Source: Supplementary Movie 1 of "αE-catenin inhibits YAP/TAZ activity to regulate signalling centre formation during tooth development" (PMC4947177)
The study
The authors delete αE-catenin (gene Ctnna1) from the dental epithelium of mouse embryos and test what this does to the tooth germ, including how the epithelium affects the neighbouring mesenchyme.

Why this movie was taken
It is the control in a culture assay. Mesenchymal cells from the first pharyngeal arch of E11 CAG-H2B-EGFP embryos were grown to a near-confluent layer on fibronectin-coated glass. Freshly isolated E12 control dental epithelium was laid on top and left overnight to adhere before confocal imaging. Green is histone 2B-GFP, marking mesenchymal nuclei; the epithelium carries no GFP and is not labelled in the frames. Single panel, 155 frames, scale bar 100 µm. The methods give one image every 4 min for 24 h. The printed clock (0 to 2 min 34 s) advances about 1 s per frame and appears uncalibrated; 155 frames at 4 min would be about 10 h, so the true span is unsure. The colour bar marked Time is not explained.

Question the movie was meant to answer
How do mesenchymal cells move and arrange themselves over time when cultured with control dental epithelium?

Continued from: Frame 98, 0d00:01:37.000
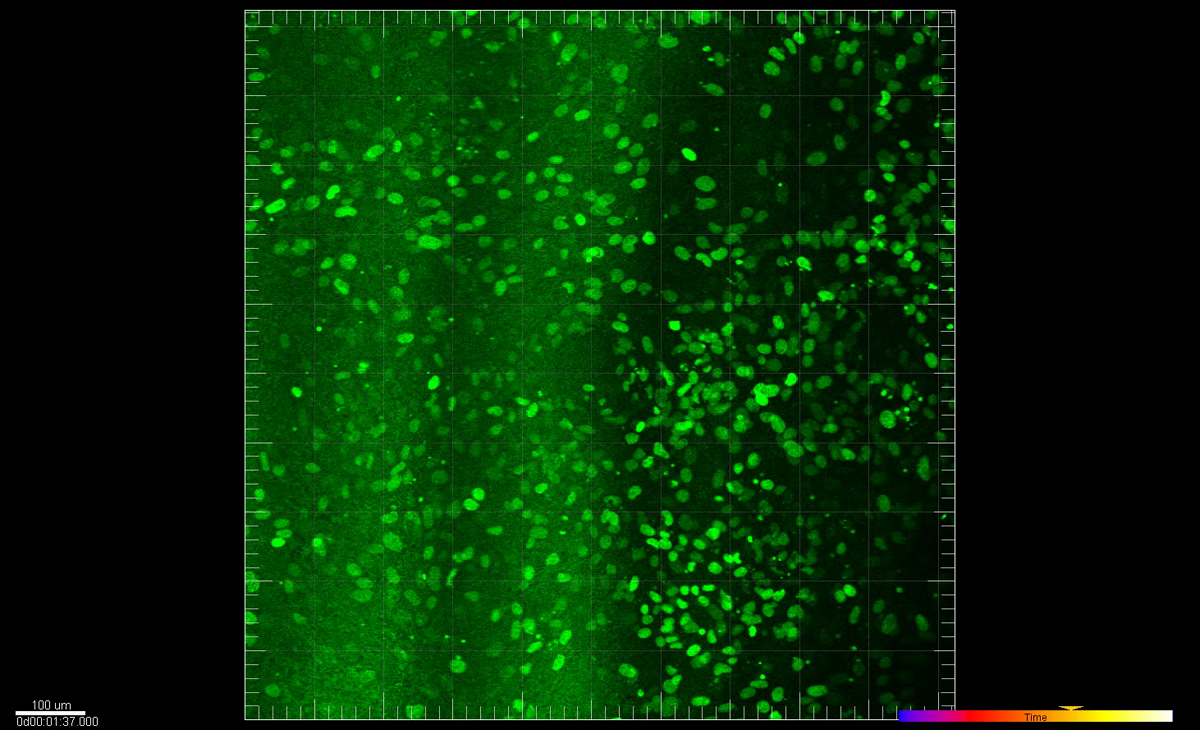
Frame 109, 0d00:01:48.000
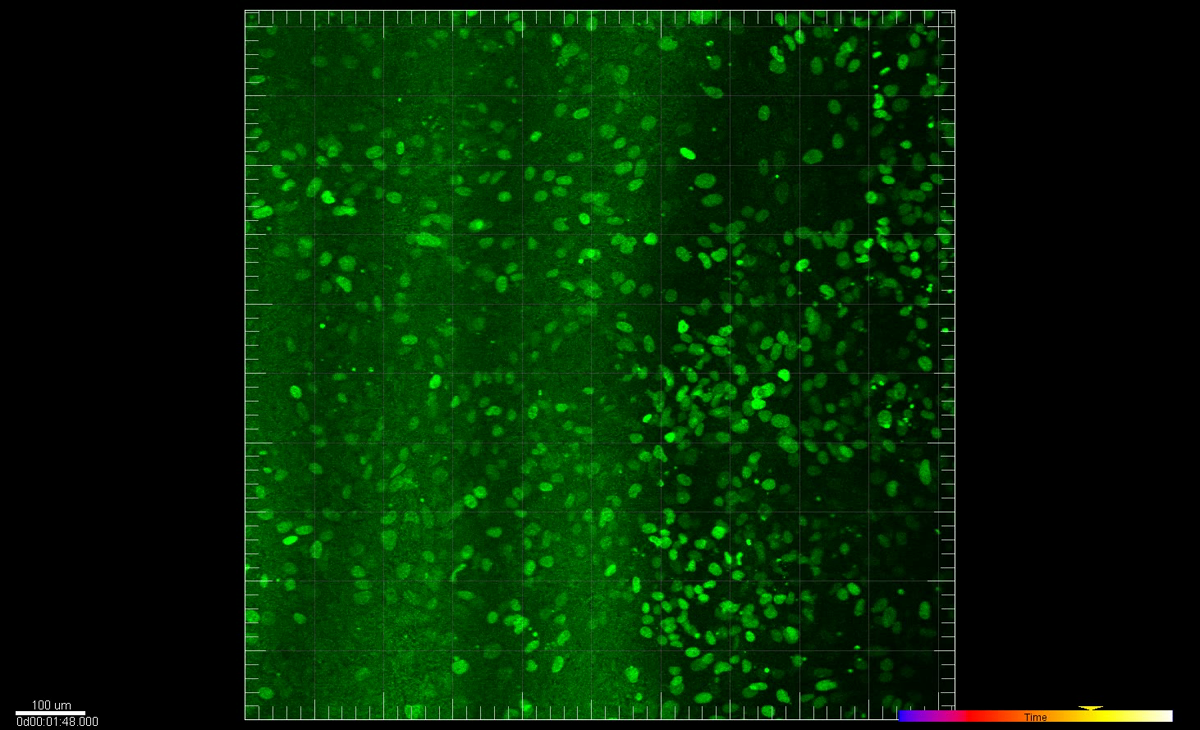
The mesenchyme is packing locally along the edge of the open strip, although its crowded groups do not merge. At the far side of the strip, nuclei fill in the arc beneath the upper group, lying closer together and partly end to end, while the strip beside them stays nearly empty. A cell-cell adhesive band, or cells gathering along an unseen epithelial edge, would both look like this.

The formerly fast cell beside the nearly empty patch stays almost fixed, extending its pause to about 44 min more at the stated interval. With space still ahead of it, physical crowding is an unlikely cause; loss of polarity or firmer fibronectin adhesion could hold it, and any steady attractant is not sustaining its run.

In the sparse layer, an elongated nucleus crawls about 15–20 µm toward the crowded territory, while its neighbours shift less. A slender, curved nucleus persists without separating, so it is more likely squeezed by its surroundings than held in metaphase. Near the lower group, a few nuclei draw into a tighter cluster, perhaps through transient cell-cell adhesion.

Apoptotic fragments at the far margin persist, so clearance there is slow. Widespread nuclear dimming fits focus or illumination, not cell loss.

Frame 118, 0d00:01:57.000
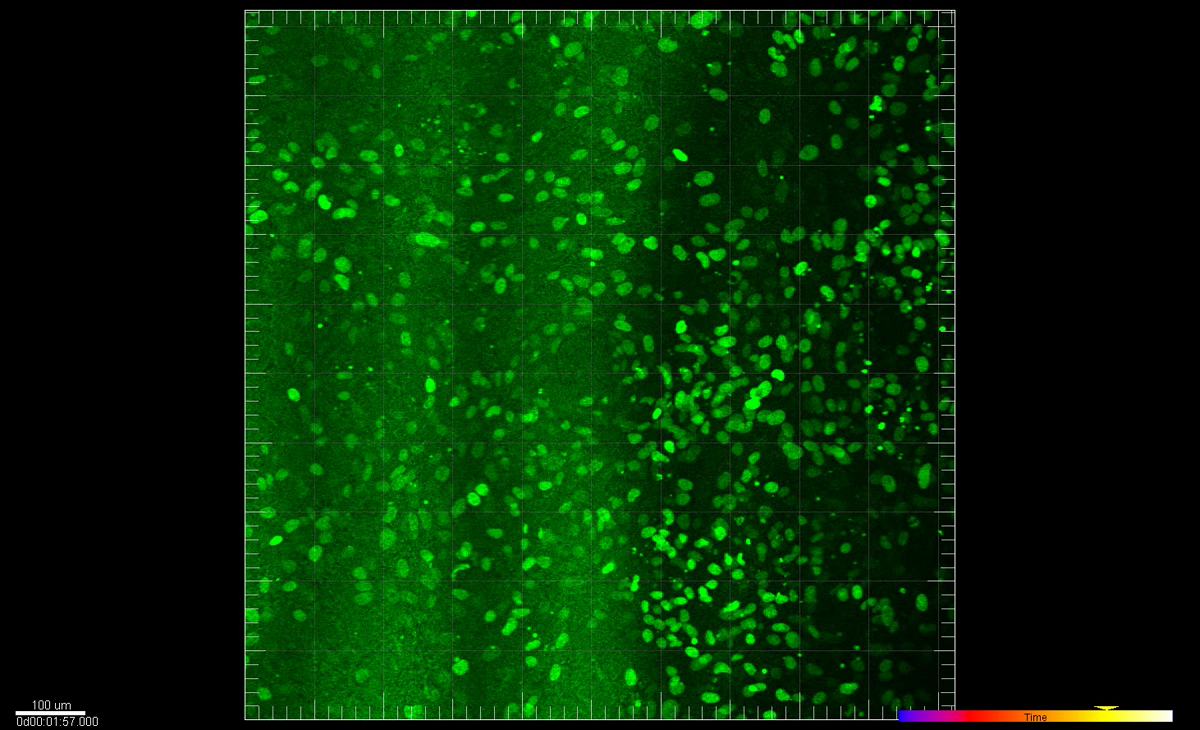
Proliferation continues in this mesenchyme while cells keep packing along the strip's edge. In the sparse layer, just outside the lower crowded group, one nucleus passes through an irregular, ring-like form and a bright compact clump, then appears as two small chromatin bodies that stay apart. This fits prometaphase chromosomes gathering on a spindle and then separating in anaphase. It takes roughly 16–20 min at the stated interval, a plausible mitotic pace. The lasting pair argues against apoptosis, which would more often scatter several unequal fragments.

The arc of nuclei below the upper crowded group grows denser, as neighbouring cells there drift slightly inward from the far margin. With the lone division well away from it, crawling explains this better than local proliferation.

Isolated cells still move intermittently. Farther out in the sparse layer, the elongated nucleus that had crawled toward the crowded territory reverses and moves about 15–20 µm away, mostly early, then makes little net progress. The formerly fast cell beside the nearly empty patch creeps only about 10 µm, now sideways rather than onward. Both tracks fit self-polarised motility better than one sustained attractant, though local epithelial cues cannot be excluded. Apoptotic fragments persist at the far margin.

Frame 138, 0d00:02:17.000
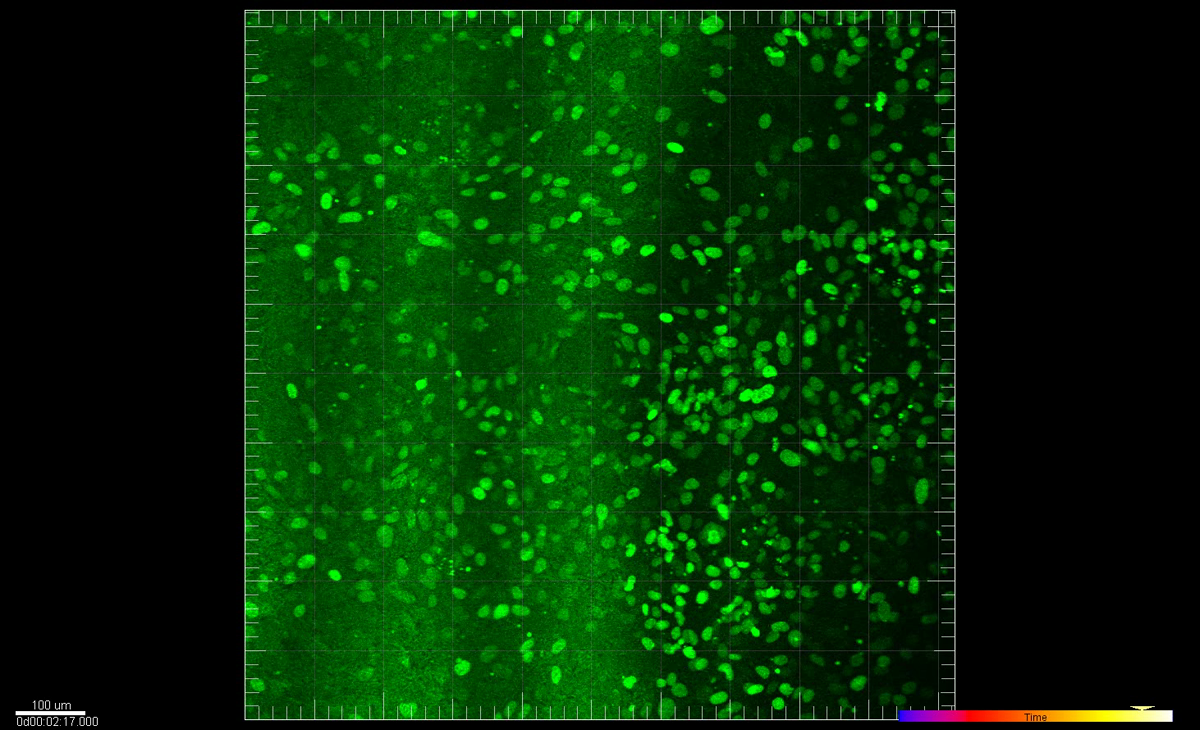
Cell death is the clearest single event in this interval, while the local packing along the strip is maintained. In the sparse layer, the slender, curved nucleus breaks into short pieces within about 32 min at the stated interval, then into a loose scatter of small bright specks that lasts to the end. Unequal fragments rather than two matched chromatin masses favour apoptosis, in which caspases drive chromatin collapse and nuclear breakup, over division. The earlier reading of simple squeezing now looks incomplete: if this is the same nucleus, it was probably already dying. The cause is unknown; poor survival signalling or culture stress could contribute.

The surviving mesenchyme shares no field-wide direction, although near neighbours still tend to move alike. At the top of the upper crowded group, a bright nucleus moves about 20 µm outward and swings from steep to nearly level, while the once-fast cell beside the nearly empty patch creeps only about 10 µm. Beneath the upper group, nuclei remain packed in a curved band along the strip, many elongated along its edge. The two groups stay separate, so cells have gathered locally without merging them.

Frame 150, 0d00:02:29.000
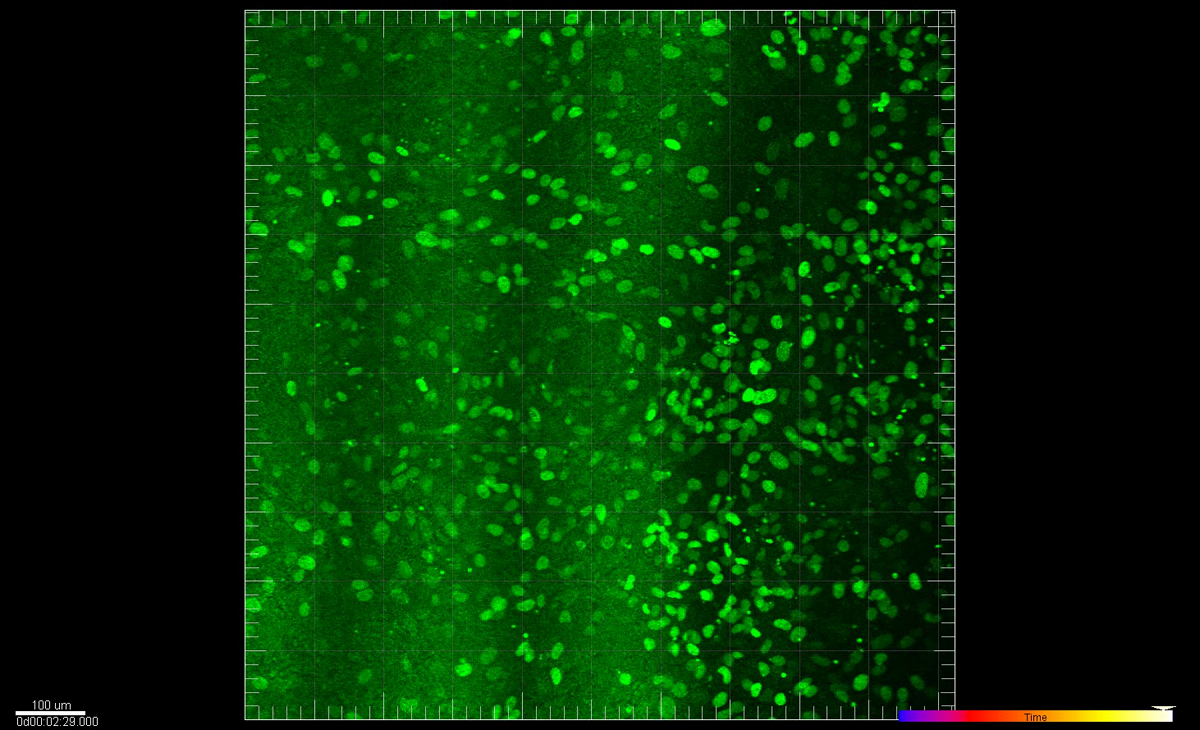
The dead cell's remains are now probably being cleared. The apoptotic specks in the sparse layer thin out and fade gradually over about 48 min at the stated interval, leaving few distinct fragments. Neighbouring mesenchymal cells may be engulfing them, although fragments leaving the focal plane would look similar.

Survivors still crawl, and one runs. Farther out in the sparse layer, a bright oval nucleus moves away from the crowded territory, passes close between two neighbours that barely shift, and continues toward the margin. It covers roughly 110 µm, over 2 µm/min on average at the stated interval and fastest as it leaves those neighbours. It is probably one cell throughout, because no other nucleus there is as bright. Contact therefore did not stop it, which fits persistent, self-polarised crawling, although a local cue remains possible.

At the edge of the lower crowded group, several nuclei draw into a short, tight, curved chain, which fits local cell-cell adhesion or crowding. The curved band beneath the upper group persists beside the sparse strip, so packing remains local and no single condensation has formed. The unseen epithelium prevents deciding whether it guides the packing.

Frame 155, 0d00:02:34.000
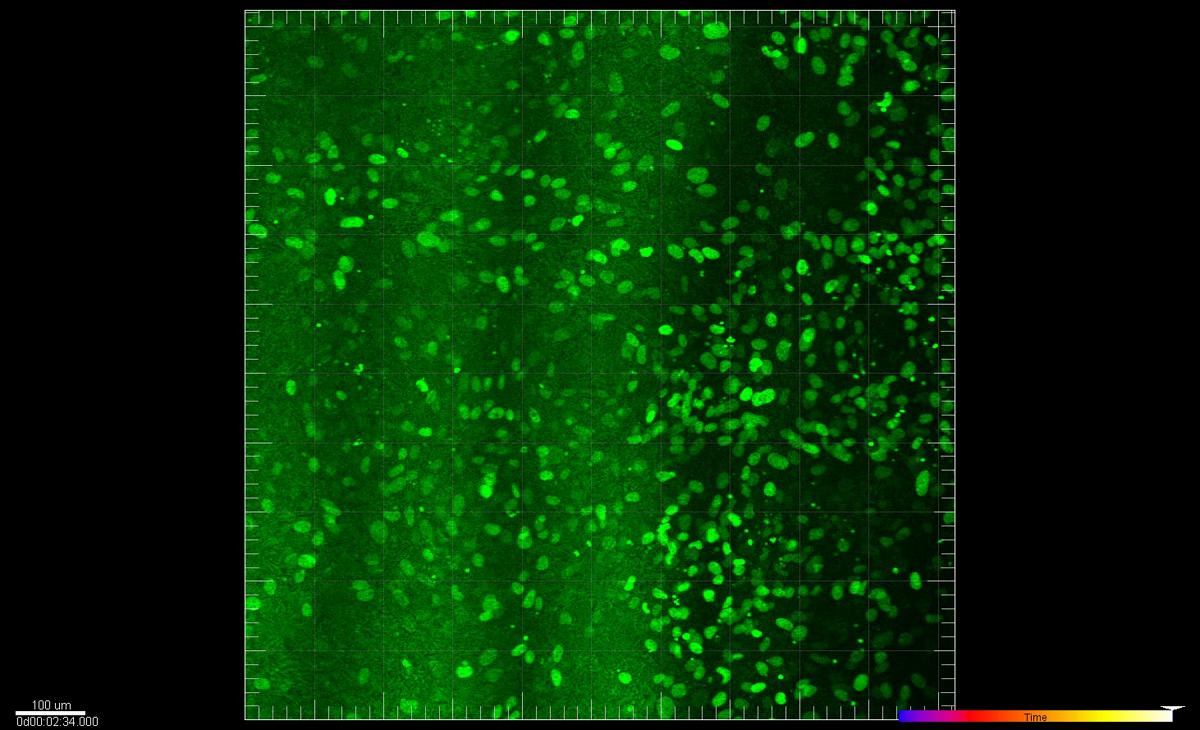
The mesenchyme ends the movie still locally motile and still dividing, with cells packed along the strip but no single condensation. In the sparse layer, one nucleus condenses to an irregular, ring-like form, then to a compact bar, and finally separates into two small, bright chromatin bodies roughly 20 µm apart. The whole sequence takes about 16–20 min at the stated interval and fits prometaphase, metaphase and anaphase.

Elsewhere in that layer, neighbouring nuclei draw into a bright, upright clump within about 8–12 min at the stated interval. Crawling cells may be overlapping or pressing together; there is no clear sign of division. The short chain at the lower group's edge persists but straightens slightly, so its cells stay close while shifting.

The curved band beneath the upper group remains tightly packed, with the strip beside it nearly empty, and nuclei also line the far border of the nearly empty patch. Such borders are what mesenchyme gathering along unlabelled epithelium could produce, but adhesion between mesenchymal cells could make similar edges. Plating and the unfilmed overnight adhesion may have set the starting groups. Only an epithelial outline and the mutant comparison can test this.

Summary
Jaw mesenchymal cells crawl on fibronectin, contact neighbours, divide and die, while unlabelled dental epithelium may guide them through secreted signals. H2B-GFP shows only their nuclei. Times in parentheses assume 4 min per frame. At clock 0 s the mesenchyme is already uneven, with crowded groups, a sparse layer and a nearly empty patch. By 22–25 s (about 1.5 h) most cells have shifted by less than a nuclear diameter; near neighbours tend to move alike, and some divide. From 65 to 92 s (4.3–6.1 h) one cell runs over 100 µm and then pauses, while nuclei in the lower group form a temporary row. Cells at the far side of the strip meanwhile move toward the upper group, forming a loose arc along its edge. After 92 s this arc fills into a tight, curved band that lasts to the end. Division recurs, with full sequences near 25–27, 110–114 and 149–153 s. Chromatin fragmentation consistent with apoptosis appears by 45 s and again by 137 s, and many specks later fade. By 154 s (about 10 h) no single condensation has formed.

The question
The movie answers the question partly. With control epithelium, mesenchymal cells move intermittently, share weak local directions, and pack into a band beside the strip without gathering into one compact mass. Nuclear cover in the band roughly doubles between 92 and 154 s, while the strip stays nearly empty; some early rise may be brightening near 97 s, but it continues afterward. Typical spacing between nearest nuclei across the field stays near 23 µm, so packing is local. The fast cell stalling despite open space (92–117 s) argues against one steady pull on every cell. Whether the band follows the epithelium cannot be told, because its edge is unseen and overnight rearrangement was not filmed. The companion mutant movie is captioned as a failure to condense. Its layer starts much denser (about 1,020 against 620 detected nuclei) and its neighbours move alike to a similar or greater degree, so crowding and shared direction alone do not identify the αE-catenin effect; distance from an outlined epithelium is needed.

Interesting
1. Mesenchymal nuclei line up in a band beside the strip and along the border of the nearly empty patch (compare 65, 92, 117 and 154 s). This could mark cells gathering along an epithelial edge, or sorting by adhesion. I am fairly confident of the band, less of its cause. Labelled epithelium, nuclear tracking and FGF8 or Semaphorin 3F blockade would test it.

2. Isolated cells alternate long runs with pauses and reversals: one runs and stalls (65–117 s), and another probably covers about 110 µm past stationary neighbours (137–149 s). This could mean that polarity and confinement, more than steady attraction, set their movement. I am moderately sure of the runs, less of the cause. Membrane and actin reporters, with speed measured against local density and distance to epithelium, would help.

3. Fragments in the sparse layer fade within a few hours, whereas a cluster at the far margin lasts much longer (25, 92 and 117 s). Neighbour density or phagocytic ability may set clearance. Confidence is low, because focus loss or new deaths could mimic this; a rod-shaped nucleus that travels (25–65 s) also fades by about 100 s without visibly fragmenting. A live caspase reporter, membrane labelling and phosphatidylserine blockade would test it.

